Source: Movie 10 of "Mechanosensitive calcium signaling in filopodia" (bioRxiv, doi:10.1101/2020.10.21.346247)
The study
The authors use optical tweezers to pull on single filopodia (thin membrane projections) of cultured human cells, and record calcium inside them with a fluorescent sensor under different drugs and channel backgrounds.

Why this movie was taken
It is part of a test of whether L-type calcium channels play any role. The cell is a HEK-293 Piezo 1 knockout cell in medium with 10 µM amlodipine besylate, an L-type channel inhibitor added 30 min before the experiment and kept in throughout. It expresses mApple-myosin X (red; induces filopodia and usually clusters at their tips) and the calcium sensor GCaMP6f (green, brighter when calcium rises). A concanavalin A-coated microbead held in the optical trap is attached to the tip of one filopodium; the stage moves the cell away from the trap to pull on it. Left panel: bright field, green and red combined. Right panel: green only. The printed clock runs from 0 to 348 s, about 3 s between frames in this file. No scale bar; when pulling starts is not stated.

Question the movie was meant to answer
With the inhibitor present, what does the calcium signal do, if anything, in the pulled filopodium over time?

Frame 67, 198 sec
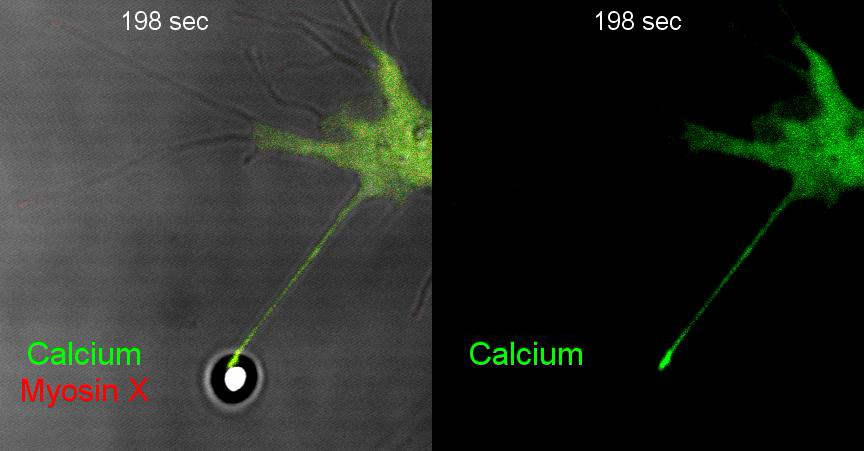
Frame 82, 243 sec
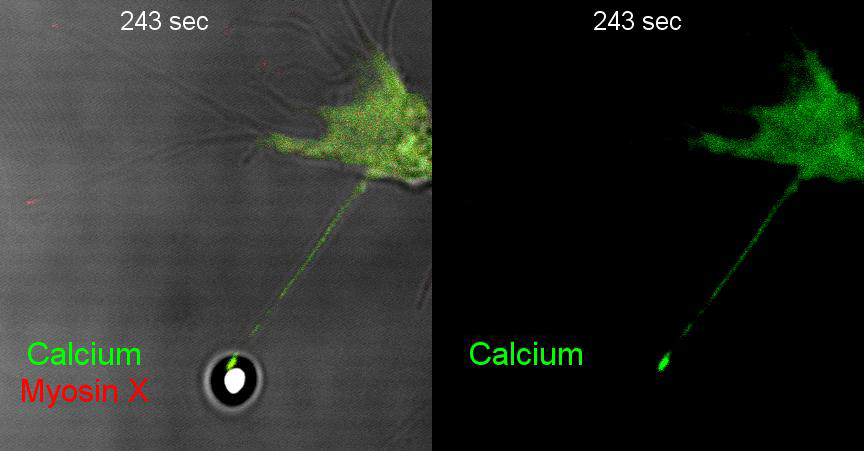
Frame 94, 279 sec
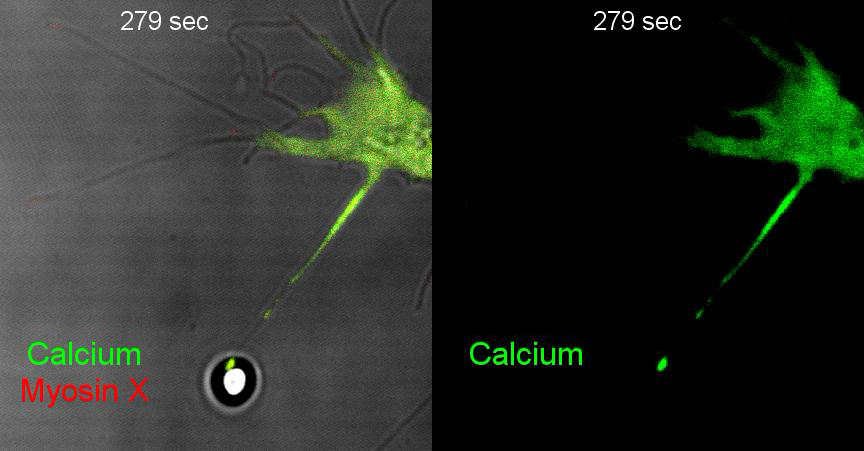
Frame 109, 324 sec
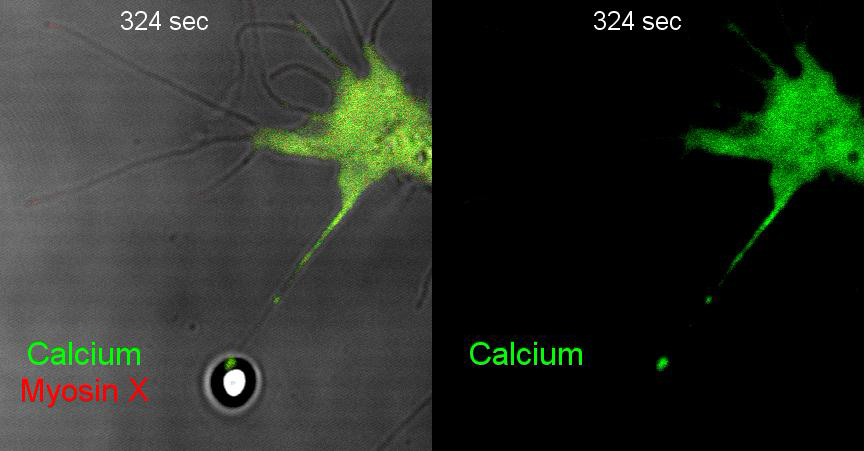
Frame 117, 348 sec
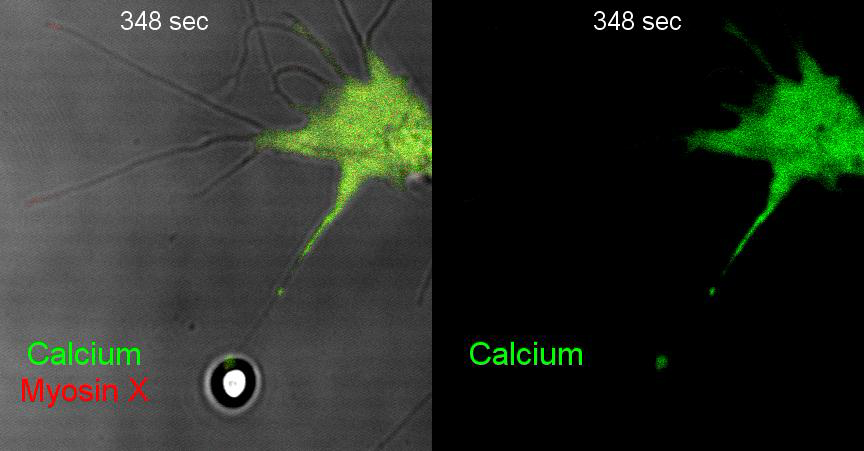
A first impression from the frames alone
Filopodial contents separate from the bead and retreat, leaving a thin strand. Seen: after the stage stops, a near-dark gap opens next to the bead and widens as a bright spot travels toward the root. Bright field still shows a faint strand to the bead, even at the end. Inference: the actin core and its cytoplasm have probably let go of the tip and are carried back, leaving bare membrane tube. It is unusual to see the moment of separation, and it follows the end of pulling, not its peak. Alternatives are cytoplasm draining out of a thinning tube without core detachment, or loss of calcium signal in an intact segment.

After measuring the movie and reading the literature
Pulled filopodium's contents let go of the bead
In one pulled filopodium, the thick bright part separated from the bead-held tip and moved back toward the cell, leaving a very thin strand and a small bright remnant on the bead; the same laboratory had already described this kind of outcome in 2019.

A filopodium is a membrane tube around a bundle of actin that flows back into the cell. A bead on its tip normally feels the cell's pull through that bundle. This movie may show the link failing, but neither actin nor membrane is labelled and force is uncalibrated here, so the failure itself is inferred.

What is seen, in one filopodium: at frames 67-69 (198-204 s), earlier than the first reader stated, green beside the bead falls from 346 to 146 and bright-field contrast from 32.5 to 20.9, so the segment thins and does not merely lose calcium signal. Bead displacement, past its peak, falls fastest then. By frame 86 the gap is dark. A spot, also a swelling in bright field, moves rootward by 57 px in 132 s. A thin strand persists in 21 of 21 late frames; off-axis controls show none.

The likeliest reading is that the core and its cytoplasm came free of the tip, leaving a membrane tether (about 0.7). Bands on the shaft already moved rootward before separation, and the estimated speed of about 25 nm/s is close to the paper's 26.9 nm/s bead drift, so flow may carry the contents.

The other movies support separation but not every detail. A gap and retreat appear in 2 of 5 opened: Movie 12 and Movie 9, where myosin X sits at the retreating end. Movie 7 stays intact. The strand was resolved in only 1 of the 3 separating filopodia. The bead fell back at onset in only 1 of 3: in Movie 12 it kept moving toward the cell and in Movie 9 it plateaued. Retreat in those two was fast then slow, more like recoil than steady flow. A draining tube that still carries load therefore remains possible (about 0.2).

The source paper plots the event without remark: Fig 4F contains the bands and gap, and keyword searches found no mention. The phenomenon is known: the same group reported F-actin-free tethers as the majority outcome with concanavalin A beads, the coating used here.

What is left is a calcium hint from one cell. Tip and shaft flickered together before separation (r about 0.7) and not after (0.12). Partial tip saturation, weaker shaft flicker afterwards and wide null distributions limit this. For reading this heatmap, late dimming beside the tip is at least partly loss of volume, not only of calcium.

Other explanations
A) Cytoplasm drains from a thinning tube with the core still attached or still bearing load: about 0.2. For: green and thickness fall together, proximal bulges appear (frames 70-76, 94-100), and load is not lost at separation in Movies 9 and 12 or fully in Movie 10. Against: features move as a train; the residual strand is far fainter than a normal shaft.
b) Membrane pearling or pinching carries the spot: about 0.06. For: beads form along the shaft in Movie 12, frames 91-96. Against in Movie 10: sustained one-way motion of several bands.
c) Calcium falls locally in an intact segment: about 0.02. Bright-field contrast falls too.
d) Focus or display artefact: about 0.02. Strand and spot stay sharp; defocus may explain late tip dimming only.

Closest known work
PMC6689027 (Alieva et al. 2019, Nat Commun; opened at matching passages). Same: myosin X filopodia, trapped bead at the tip, stage pulling. It lists 'formation of a membrane tether lacking F-actin between the bead and filopodium tip' as one of three outcomes, the majority with concanavalin A beads; SMIFH2 removed actin from the tip, leaving a tether to the bead while force fell to zero. Differs: HeLa-JW cells, labelled actin, no calcium imaging, forces of a few pN. Left as new: only the calcium behaviour of tip and shaft after separation, in one cell.
Bornschlogl et al. 2013 PNAS (title in the source's reference list; not found by search a check, not opened): a lead only.
PMC13578904 (search abstract only, not opened): actin retraction in nanotubes pulled from axons; a different structure.

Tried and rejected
Red/green ratio at the retreating spot: spot about 0.4-0.8, shaft about 0.4-0.5; inconclusive. Force from bead displacement: rejected, pixel size is estimated, the baseline may drift, and 10 px would imply about 290 pN, above the stated 0-200 pN. Strand in Movies 9 and 12: not found; the same measure gave -7.9 on the Movie 9 shaft. A fall in bead displacement at separation in Movies 9 and 12: not found. Tip-shaft correlation with unsaturated pixels before separation: 0.67 is just above its null maximum (0.61), 0.48 is inside its null. Automatic red-spot tracking in Movie 9 before frame 98 failed; earlier frames judged by eye. The root-position measure is unreliable after about frame 105.

